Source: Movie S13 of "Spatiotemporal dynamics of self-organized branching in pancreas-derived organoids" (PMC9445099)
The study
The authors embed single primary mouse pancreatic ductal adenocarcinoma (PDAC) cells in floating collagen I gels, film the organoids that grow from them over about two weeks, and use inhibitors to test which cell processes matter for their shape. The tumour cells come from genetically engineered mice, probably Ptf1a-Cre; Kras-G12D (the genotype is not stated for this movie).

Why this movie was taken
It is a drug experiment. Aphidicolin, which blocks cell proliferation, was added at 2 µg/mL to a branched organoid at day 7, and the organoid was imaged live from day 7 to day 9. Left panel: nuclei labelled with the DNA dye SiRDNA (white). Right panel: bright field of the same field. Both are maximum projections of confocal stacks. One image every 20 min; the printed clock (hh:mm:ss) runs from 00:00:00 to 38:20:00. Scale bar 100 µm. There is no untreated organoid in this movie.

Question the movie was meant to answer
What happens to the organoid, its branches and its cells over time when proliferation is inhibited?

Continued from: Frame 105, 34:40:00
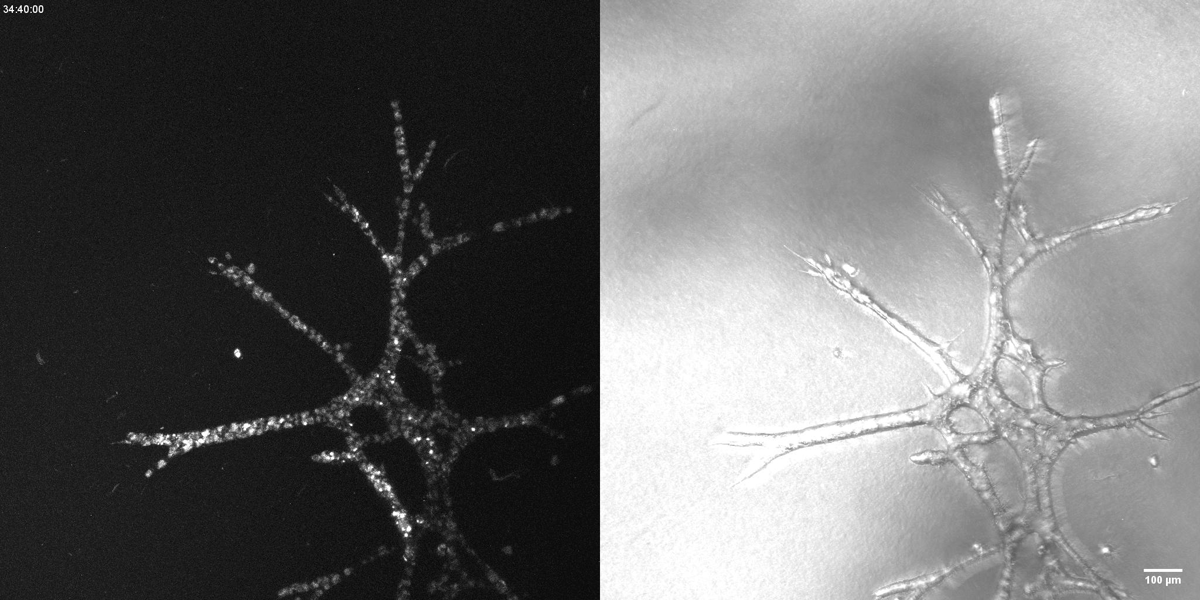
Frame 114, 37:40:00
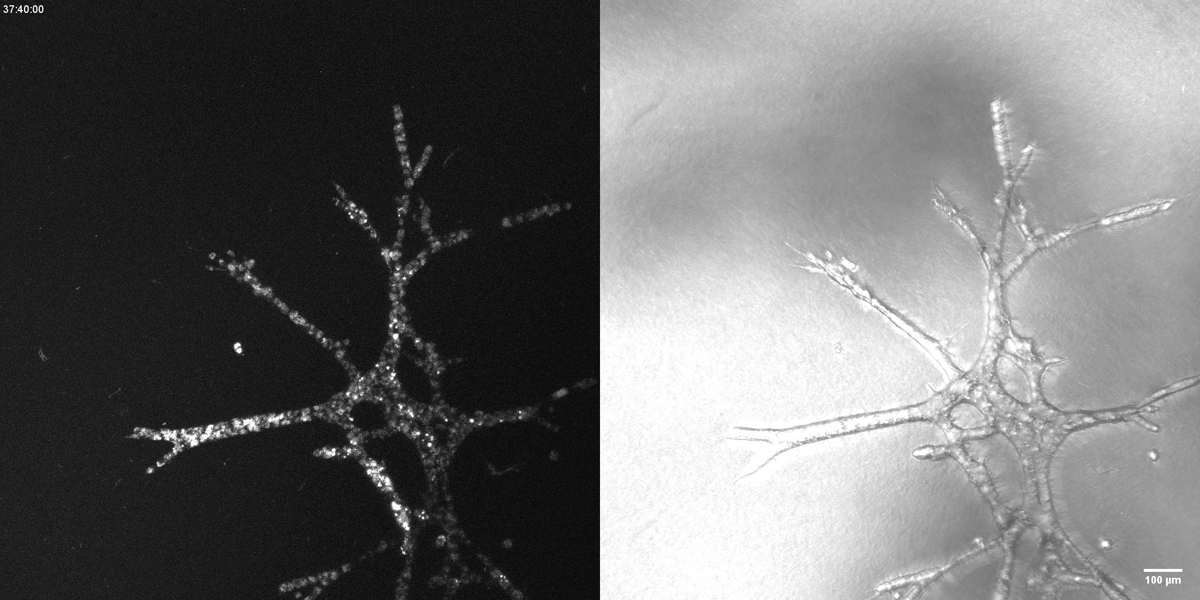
Invasion has nearly stopped across the visible organoid at about 38 hours, and several tips are withdrawing. The diagonal branch, the last clear invader, keeps its spiky front, but its leading nuclei now move little beyond the gel; the rounded body that had stayed beside it now abuts its head. The topmost tip draws back by about 15–20 µm, as does the short branch to its right, and the leading prong of the thick branch and the short branch on the left by 10–20 µm, in the last as bright nuclei become more conspicuous.

In the right-hand branch, the nucleus-poor stretch of cord, first opened many hours ago and later narrowed, widens again to roughly 80 µm as the nucleus at its front edge moves back out toward the tip. The outline stays continuous. Cells are therefore shuttling along this cord while none visibly fills the space from behind, though weak or out-of-focus signal could exaggerate the gap.

SiRDNA-bright spots persist in the hub, trunk and lower branch and become more numerous. Both lobes of the isolated body are now intensely bright and remain side by side. Because the two lobes were present from the start and condensed hours apart, successive collapse of two neighbouring nuclei fits better than division. The branches hold together, so stalled outgrowth and probable deaths have not dismantled the tree; whether aphidicolin caused either remains untested here.

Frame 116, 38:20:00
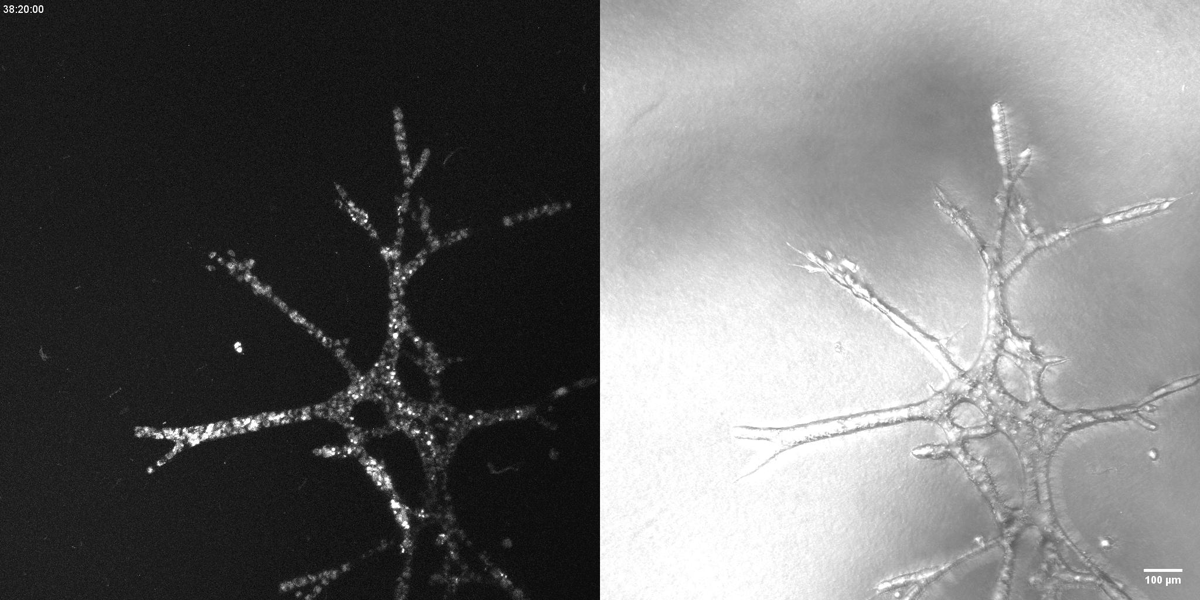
The organoid ends the recording with outgrowth almost halted but its branched architecture intact. Relative to nearly stationary neighbouring debris, the front of the thick branch's leading prong draws back another 15 µm or so. Its pointed SiRDNA signal becomes blunt while the stalk behind stays packed, which suggests that protrusion or anchorage to collagen is weakening rather than that cells have run out. The short branch right of the topmost one also keeps shortening, by about 10 µm, and its end turns blunt and bright. Over these 40 minutes the topmost tip shows no clear further change. The diagonal branch's front nuclei shift slightly among themselves without gaining ground, so some cells there are still motile.

The nuclear gap in the right-hand branch persists, and the isolated body's two DNA lobes still do not separate, further favouring death over division.

Across 38 hours, existing cells sustained invasion well after aphidicolin was added, then tips stalled and some withdrew as probable pyknosis accumulated. Continued branch cohesion therefore does not require visible outgrowth. Without resolved divisions or an untreated organoid, the movie cannot show that blocked proliferation caused the stall.

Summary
This PDAC organoid is a multicellular tree that invades collagen from its tips: protrusions explore the matrix, and cells follow them along the branches. Aphidicolin should stop DNA replication while leaving the motility machinery intact. Over the first 28 hours, existing cells keep invading while the gel compacts around them. The topmost tip advances by roughly 230 µm relative to the gel, about 8 µm/h, while other tips pause and restart independently. Cells also move between parts of the tree: a trunk protrusion meets the short side branch by 07:00 and becomes a nucleated bridge, a detached body appears to join the diagonal branch by 15:20, and a single cell leaves the trunk, loses its tether at about 19:00 and reaches the diagonal branch by about 24:00. Compact SiRDNA-bright spots, probably pyknotic nuclei, appear from about 16:00 and multiply around the hub and lower branch after 25:00. The topmost tip stops soon after 28:20 and slips back by 40–50 µm by the end, leaving the diagonal branch as the last clear invader until about 34:40. Other tips shorten slightly near the end. The main branches stay in place, so cell adhesion and surrounding collagen probably preserve the architecture after outgrowth slows.

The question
The movie answers this partly. With aphidicolin present, the branched form persists and existing cells first continue to invade (00:00 to 28:20). Outgrowth then fades, some tips withdraw, and bright, condensed nuclei accumulate (28:20, 31:20, 38:20). New branch trunks do not form, although small spikes, prongs and a bridge do. Proliferation block is assumed from the drug, because divisions cannot be resolved and brightening SiRDNA prevents reliable cell counts.

The authors' caption for this movie says that aphidicolin prevents proper extension. In their untreated day 7–8 movie (Supplementary Movie 3) the longest tip advances at roughly 7–9 µm/h, similar to the fastest tip here, while that organoid is far more branched and adds more side branches and cells. Their untreated day 7–9 movie (Supplementary Movie 9) switches its deformation pattern, from extension toward thickening, at about 26 hours, and in this organoid type thickening normally brings branch retraction and loss of spiky tips (PMC11269295). The late stall and retreat could therefore reflect lack of new cells, replication stress and death, dye toxicity (SiR-DNA alone can cause DNA damage responses and G2 arrest, PMC5962532), or this normal switch. Single organoids cannot separate them: form is maintained and early extension remains possible, but how much proliferation contributes is not measured.

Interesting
1. The thick branch's prong stalls and retreats while its stalk stays packed (31:20, 38:20), and the topmost tip retreats too. Protrusion or collagen anchorage, rather than cell supply, may limit advance. Confidence is moderate; traction microscopy with actin and adhesion reporters, with and without aphidicolin, could test this.

2. Cells redistribute along and between branches. In the right-hand branch a nucleus-poor stretch opens to about 75 µm by 25:00, narrows by about 33:00 and widens again by 37:40 as one nucleus moves back and forth; a single cell also crosses from trunk to diagonal branch. Back-and-forth migration accompanies branch elongation in mammary organoids (PMC8115695), and with no new cells it might leave lasting gaps. Confidence is moderate for the movements and low for the link to proliferation. Membrane labelling and nuclear tracking, with and without aphidicolin, would test it.

3. Probable pyknotic nuclei concentrate around the hub and lower branch, while some tips still advance (25:00, 28:20). Interior cells may cycle more, making them vulnerable to replication stress, or the thicker tissue may simply contain more nuclei. Confidence is moderate for death and low for its cause. EdU labelling before treatment, γH2AX and cleaved caspase-3 staining, normalised to local cell number and compared with vehicle controls, would test this.

